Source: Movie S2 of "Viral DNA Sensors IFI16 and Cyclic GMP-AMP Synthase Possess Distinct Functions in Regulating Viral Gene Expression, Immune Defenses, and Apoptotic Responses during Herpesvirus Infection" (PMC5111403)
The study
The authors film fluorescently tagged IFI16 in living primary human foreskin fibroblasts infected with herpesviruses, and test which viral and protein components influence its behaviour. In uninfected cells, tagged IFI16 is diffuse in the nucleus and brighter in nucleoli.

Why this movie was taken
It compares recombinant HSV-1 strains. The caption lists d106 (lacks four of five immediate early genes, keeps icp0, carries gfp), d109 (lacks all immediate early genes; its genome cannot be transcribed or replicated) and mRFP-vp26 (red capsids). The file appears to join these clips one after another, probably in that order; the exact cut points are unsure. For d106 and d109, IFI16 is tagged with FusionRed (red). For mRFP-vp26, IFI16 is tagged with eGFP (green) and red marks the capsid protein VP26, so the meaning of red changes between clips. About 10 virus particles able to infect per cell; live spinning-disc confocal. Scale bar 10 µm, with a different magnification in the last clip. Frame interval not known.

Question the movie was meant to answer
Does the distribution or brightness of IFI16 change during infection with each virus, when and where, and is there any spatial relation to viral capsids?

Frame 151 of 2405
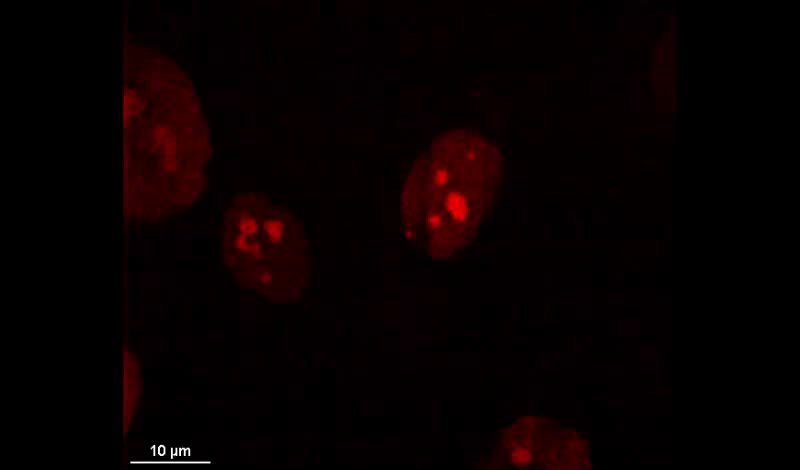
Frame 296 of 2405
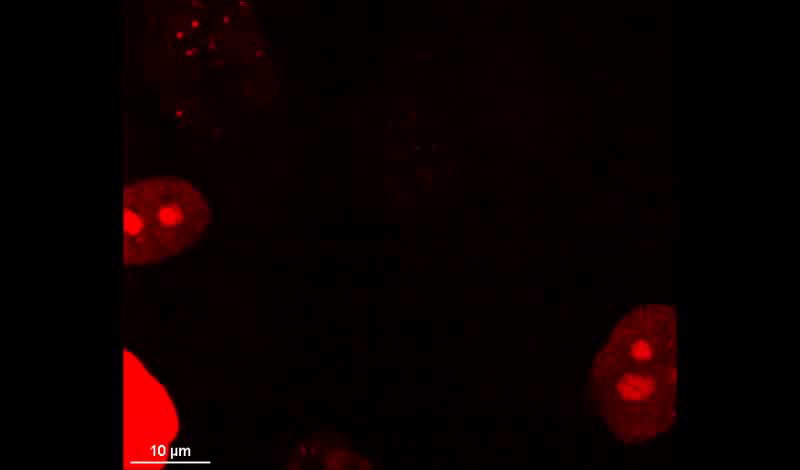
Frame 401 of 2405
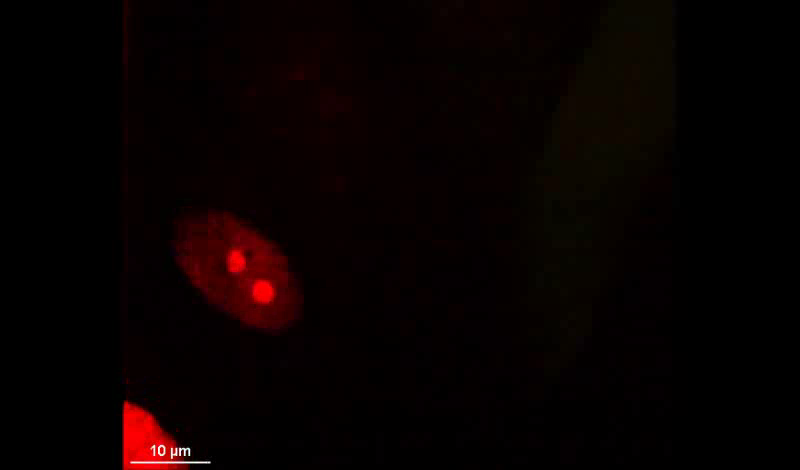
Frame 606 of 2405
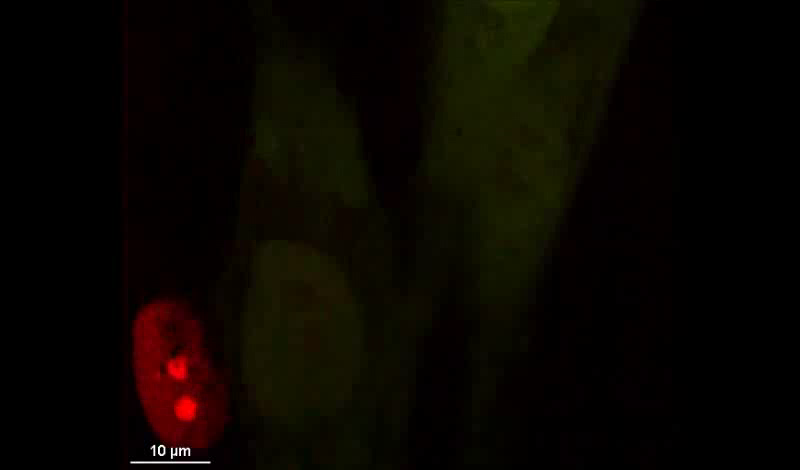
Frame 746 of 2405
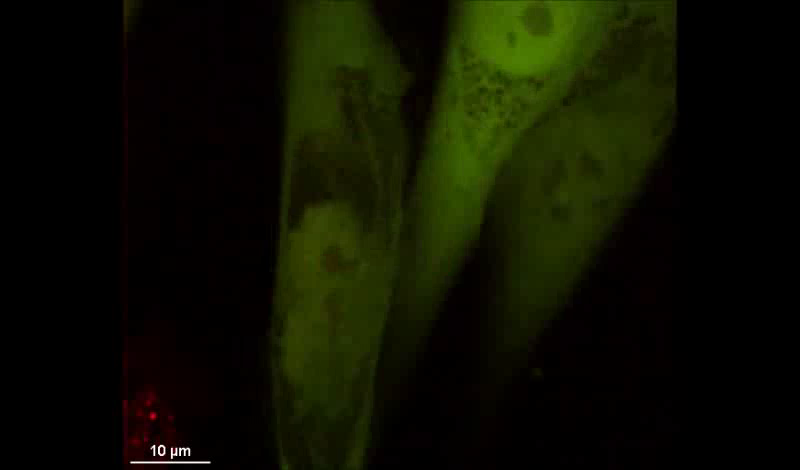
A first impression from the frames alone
Two classes of IFI16 assembly: brief single rim foci, and a many-focus wave that precedes loss. Seen: d109 nuclei make one or two foci at a time near the rim, each gone within about 20 min, with no loss. With d106 and mRFP-VP26, about a dozen foci appear together, some deep in the nucleus, just before all pools fall. Inference: the wave is probably a second recruitment that needs viral expression, perhaps to genomes already inside, and not only a larger number of arrivals. Other work reports IFI16 joining ICP0-containing foci before degradation, so the novelty is partial. The live separation of the two steps within one nucleus is the useful part.

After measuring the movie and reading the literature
IFI16 edge dots, then many dots during loss
In herpesvirus-infected human cells the DNA sensor IFI16 first makes brief dots at the nuclear edge and later many dots while it is being lost, which the source paper itself reports as its phases 1, 2 and 3.

What the movies cannot test comes first. No viral DNA, ICP0 or centromere is labelled, so cause and target rest on the paper's fixed staining. Counts are small: 5 d106 nuclei, 1 red-capsid nucleus and 2 well-seen d109 nuclei.

IFI16 is a nuclear protein that binds viral DNA. The first reader saw brief single dots at the nuclear edge, and a wave of many dots just before the protein disappears. Both kinds are there. In all 6 nuclei that lost IFI16 in view, many dots were present. Neither d109 nucleus did this; the central one made one or two edge dots at a time in six episodes, each gone within about 15-20 minutes. Neighbours stay bright while a nucleus fades, so bleaching does not explain the loss. Movie S1A repeats the wave and loss in 2 of 2 nuclei, and the main mock nucleus shows neither.

Three measurements went against the reader's account. In 4 of 4 measured nuclei the dot count peaks when the nuclear background has already fallen by a third or more, so the wave accompanies loss. About half of the wave dots in the red-capsid nucleus lie at the edge, and one edge dot there seems to last 40 minutes and move 1.1 µm inward. One nucleus in Movie S1A has early dots away from the edge, although a single plane cannot separate these from dots on the upper or lower surface. The dots are not merely unmasked, because two followed dots gained three- to four-fold in contrast.

The finding is the source paper's own. It names edge dots, dispersed dots and degradation as phases 1, 2 and 3, plots them in single cells, and states that d106 has all three while d109 lacks the last two. Raising the dose of a replication-competent virus adds edge dots but not dispersed dots, which supports the reader's view that the wave is not just more arrivals. Mock nuclei stay static for 9 hours.

The reader's further idea, genomes already inside, is not favoured. Dispersed dots overlap centromeres and ICP0, number about 23 at every dose, and are absent in the RING-mutant example, where a wave without loss was predicted. ICP0 is known to visit centromeres. A later paper from the same group puts the second stage at ND10 bodies and replication compartments, so a mixture remains possible.

Verdict: real, with the timing and position claims narrowed, and already published in the source paper.

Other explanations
1. Only more genome arrivals. For: about half of VP26 wave foci are at the rim, some new there. Against: phase 2 number is flat over MOI 5 to 100 while phase 1 rises; no wave in 2 of 2 d109 nuclei. About 7%.

2. Wave foci are IFI16 on genomes already inside, or on ND10 bodies holding them. For: one rim focus seems to move in and persist; a later paper of the same group calls second-stage puncta ND10 bodies and replication compartments. Against: centromere overlap, count near 23 at every dose. About 30% as the main part; a mixture is likely.

3. Unmasking as the diffuse pool falls. For: counts peak after the background has begun to fall (4 of 4 nuclei), so a relative threshold inflates late counts. Against: absolute contrast of 2 followed VP26 foci rises three- to four-fold. About 4% as the whole explanation.

4. Bleaching, focus drift, display scaling. Against: neighbours in the same frames stay bright, d109 holds for ~12 h, mock shows no loss. Below 2%. Because only one plane is shown, 'deep' can include the top or bottom envelope.

5. d109 nuclei poorly infected. Green stays at 0.6, so only rim foci mark infection; not excluded in this clip, though the fixed d109 example agrees (Fig 3F).

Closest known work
Nearest: PMC5111403 (source, opened). Same: both focus types, order, d106/d109 contrast, loss, dose test, centromere overlap. Nothing of the main finding is left as new.
PMC6650555 (passages opened): same two stages; differs in placing the second at ND10 bodies and replication compartments.
PMC5757968 (passages opened): labelled genomes; stable IFI16 recruitment in ICP0-null infection; not live two-step imaging.
PMC3447814 (passages opened): ICP0 visits centromeres and ND10 and degrades centromere proteins; no IFI16 passage returned.
PMC5086622 (passages opened): review of IFI16 and PML at incoming genomes.
PMC6343039 (search result only): IFI16 filaments in ICP0-null infection.
Everett's live IFI16 study was searched for and not returned; not read.

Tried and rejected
A threshold of 10 in VP26 counted texture (1-13 per quiet frame); 22 gave none in quiet frames after 1806. The first d106 counter was unusable in bright nuclei; a contrast threshold scaled to each nucleus replaced it, but it undercounts against the images and its sensitivity rises as the nucleus dims. d109 detections in border-cut nuclei were discarded. Mock detections (up to 3) were only in small or edge nuclei. Pairing each wave focus with a capsid could not be tested: one or two capsids visible, no viral DNA label. The 1.5 µm inward move in my first draft used the nucleolus as reference; depth from the edge gives 1.1 µm, kept here.

